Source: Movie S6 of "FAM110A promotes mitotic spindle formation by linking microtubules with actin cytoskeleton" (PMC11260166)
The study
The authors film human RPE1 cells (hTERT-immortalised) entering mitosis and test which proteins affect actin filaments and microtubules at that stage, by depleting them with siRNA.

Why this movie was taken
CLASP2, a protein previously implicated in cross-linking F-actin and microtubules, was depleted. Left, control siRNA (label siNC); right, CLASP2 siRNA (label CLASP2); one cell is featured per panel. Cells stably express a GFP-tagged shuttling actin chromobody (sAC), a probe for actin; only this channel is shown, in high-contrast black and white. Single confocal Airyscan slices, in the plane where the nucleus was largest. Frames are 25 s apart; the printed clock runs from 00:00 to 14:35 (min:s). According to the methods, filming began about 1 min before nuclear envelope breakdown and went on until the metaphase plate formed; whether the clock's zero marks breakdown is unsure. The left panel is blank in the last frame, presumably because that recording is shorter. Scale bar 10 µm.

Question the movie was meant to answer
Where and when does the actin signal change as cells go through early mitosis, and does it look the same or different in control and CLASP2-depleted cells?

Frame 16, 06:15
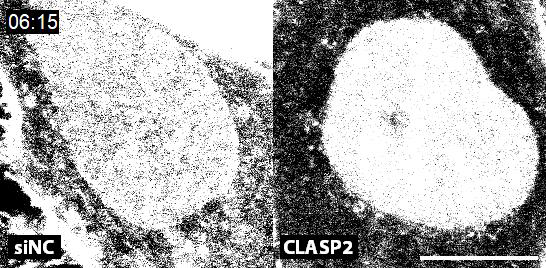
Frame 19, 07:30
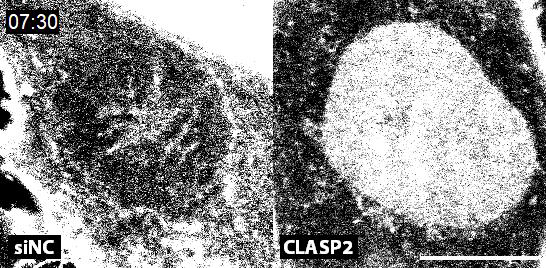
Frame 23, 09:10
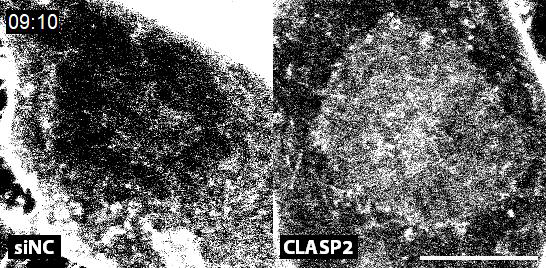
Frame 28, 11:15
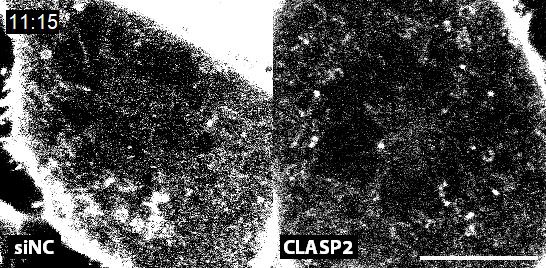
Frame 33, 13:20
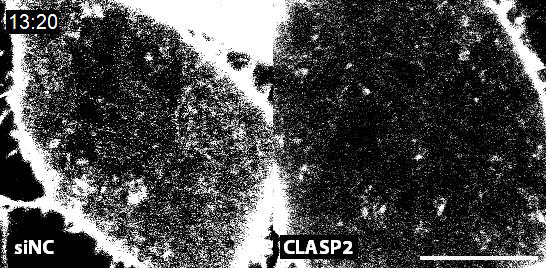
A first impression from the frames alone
Depleted cell forms a diffuse central cloud first and only a few thin strands, whereas the control forms many discrete strands. Frames: the control resolves into several short, distinct strands, densest at 07:30. The depleted cell holds a broad cloud from about 08:20 to 10:00 that narrows into a few weak diverging strands at 10:25-10:50. Knowledge: CLASP2 can cross-link F-actin and microtubules in vitro. Inference: filaments might still nucleate near a pole without CLASP2 but be less bundled or less aligned along microtubules. One cell per condition, different planes and different labelling prevent a conclusion.

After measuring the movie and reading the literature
Actin difference undone by conflicting panel labels
Two dividing cells show different-looking actin (a haze that thins to a few threads, or many short threads), but the paper's supplementary figure shows the same two cells with the control and CLASP2-depleted labels exchanged, so the difference cannot be assigned to losing CLASP2.

When a human cell enters mitosis and its nuclear envelope opens, short actin filaments briefly appear near the spindle poles. The first reader saw the CLASP2-depleted cell pass through a broad haze before making a few thin strands, while the control made many, and suggested that CLASP2 helps bundle or align them. The tests this needs (many cells, 3D, tubulin, rescue) cannot be run on this movie, which has one cell per label.

The appearance is there by eye: strands at frames 18-21 in the panel labelled siNC; a patch at about frames 20-25, then thin strands at 26-27, in the panel labelled CLASP2. Numbers do not separate the panels cleanly. At overlapping nuclear brightness, large-scale unevenness is 0.16-0.32 versus 0.15-0.28, and strand scores are z=3.4-5.5 for siNC frames 19-20 against 6.8-8.0 for CLASP2 frames 25-26. That score finds obvious strands in other controls but failed on synthetic strands in the bright patch and responds to dots, so I claim neither equality nor absence.

The decisive evidence is in the supplement. SI Fig. S3B shows these two recordings with treatments exchanged: by eye, 12 of 12 images match the movie panel with the opposite label. Its siNC 75 s image carries the strands and zig-zag dots of the movie's 'CLASP2' frame 27; its siCLASP2 row is the movie's 'siNC' frames 18-23. The siNC 100 and 125 s images look identical. In the two other movie-figure pairs compared, S1 with Fig. 4A and S7 with Fig. 5A, labels agree. I cannot tell whether movie or figure is wrong, but no directional claim about CLASP2 can rest on Movie S6.

Context is mixed but mostly negative. One of four control cells in other movies (S7) goes from patch to strands; three do not. A separate siCLASP2 cell in Fig. S3D shows no obvious cloud. The paper found no significant difference in five spindle-actin measures, though none scores a haze stage. CLASP2alpha links actin to microtubules in vitro but did not bundle actin alone.

Most likely (about 0.9, inferred) this is variation between cells, focal plane and display. A subtle CLASP2 effect on timing remains possible at about 0.03. The next step is to ask the authors which labels are correct, then score the haze stage blind in many cells in 3D with tubulin.

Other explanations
1. CLASP2 loss leaves actin less bundled or less aligned. For: the movie label as printed; CLASP2 cross-links F-actin to microtubules in vitro; 3 of 4 other control cells lack a clear patch. Against: exchanged labels in 12 of 12 panels of Fig. S3B; ns in five measures; no cloud in the other siCLASP2 cell; CLASP2alpha alone did not bundle F-actin in vitro. About 0.04.
2. The reverse: the figure is labelled correctly and CLASP2 loss gives more or earlier strands. For: Fig. S3B. Against: ns, with mean area, length, branch points and guidance events slightly lower, not higher, under siCLASP2 (the fraction of organised cells is slightly higher). About 0.03.
3. The patch is only undrained nuclear probe. For: it appears while the nucleus drains. Against: it is uneven and strands emerge from its centre at frames 26-27. A contributor, untested.
4. Different focal height relative to a pole. For: single slice; a dark spot, possibly a pole indenting the nucleus, enters both nuclei earlier (a similar spot in S3 overlies SiR-tubulin). Untested here; a likely contributor.

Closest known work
PMC11260166 (source paper; opened at passages). The nearest: same cells, same comparison, no significant CLASP2 effect. What is left beyond it is only the label conflict and an unscored haze stage in one cell.
PMC6520610 (Plessner et al. 2019; opened at passages). Same kind of probe in RPE-1 and NIH 3T3: aster-like spindle actin at prometaphase protruding into the disassembling nucleus, filaments preceding kinetochore fibres, Arp2/3-dependent. Differs: no CLASP2; no cloud stage in the passages read.
PMC10011731 (CLASP2 and F-actin; opened at passages). CLASP2alpha cross-links F-actin to microtubules in vitro but does not bundle actin alone; depleting CLASP1 and CLASP2 together disorganises actin fibres in A7r5 muscle cells. Differs: stress fibres rather than spindle actin, and both paralogues removed.

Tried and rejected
A first strand count with the negative response tail as null was set aside: it rises as background falls in every panel and counts cytoplasmic dots. The surrogate score is better but failed to recover synthetic strands at CLASP2 frames 23-24, so it is not used to claim either absence of strands or equality of the cells. Clock times were not compared across panels because each recording starts at a different time before envelope breakdown; frames were compared at similar nuclear background. No frozen frames: every frame-to-frame difference exceeded 31 grey levels. Pixel correlation of Fig. S3B with the movie could not be run because figure files were not available to scripts; matching was visual.

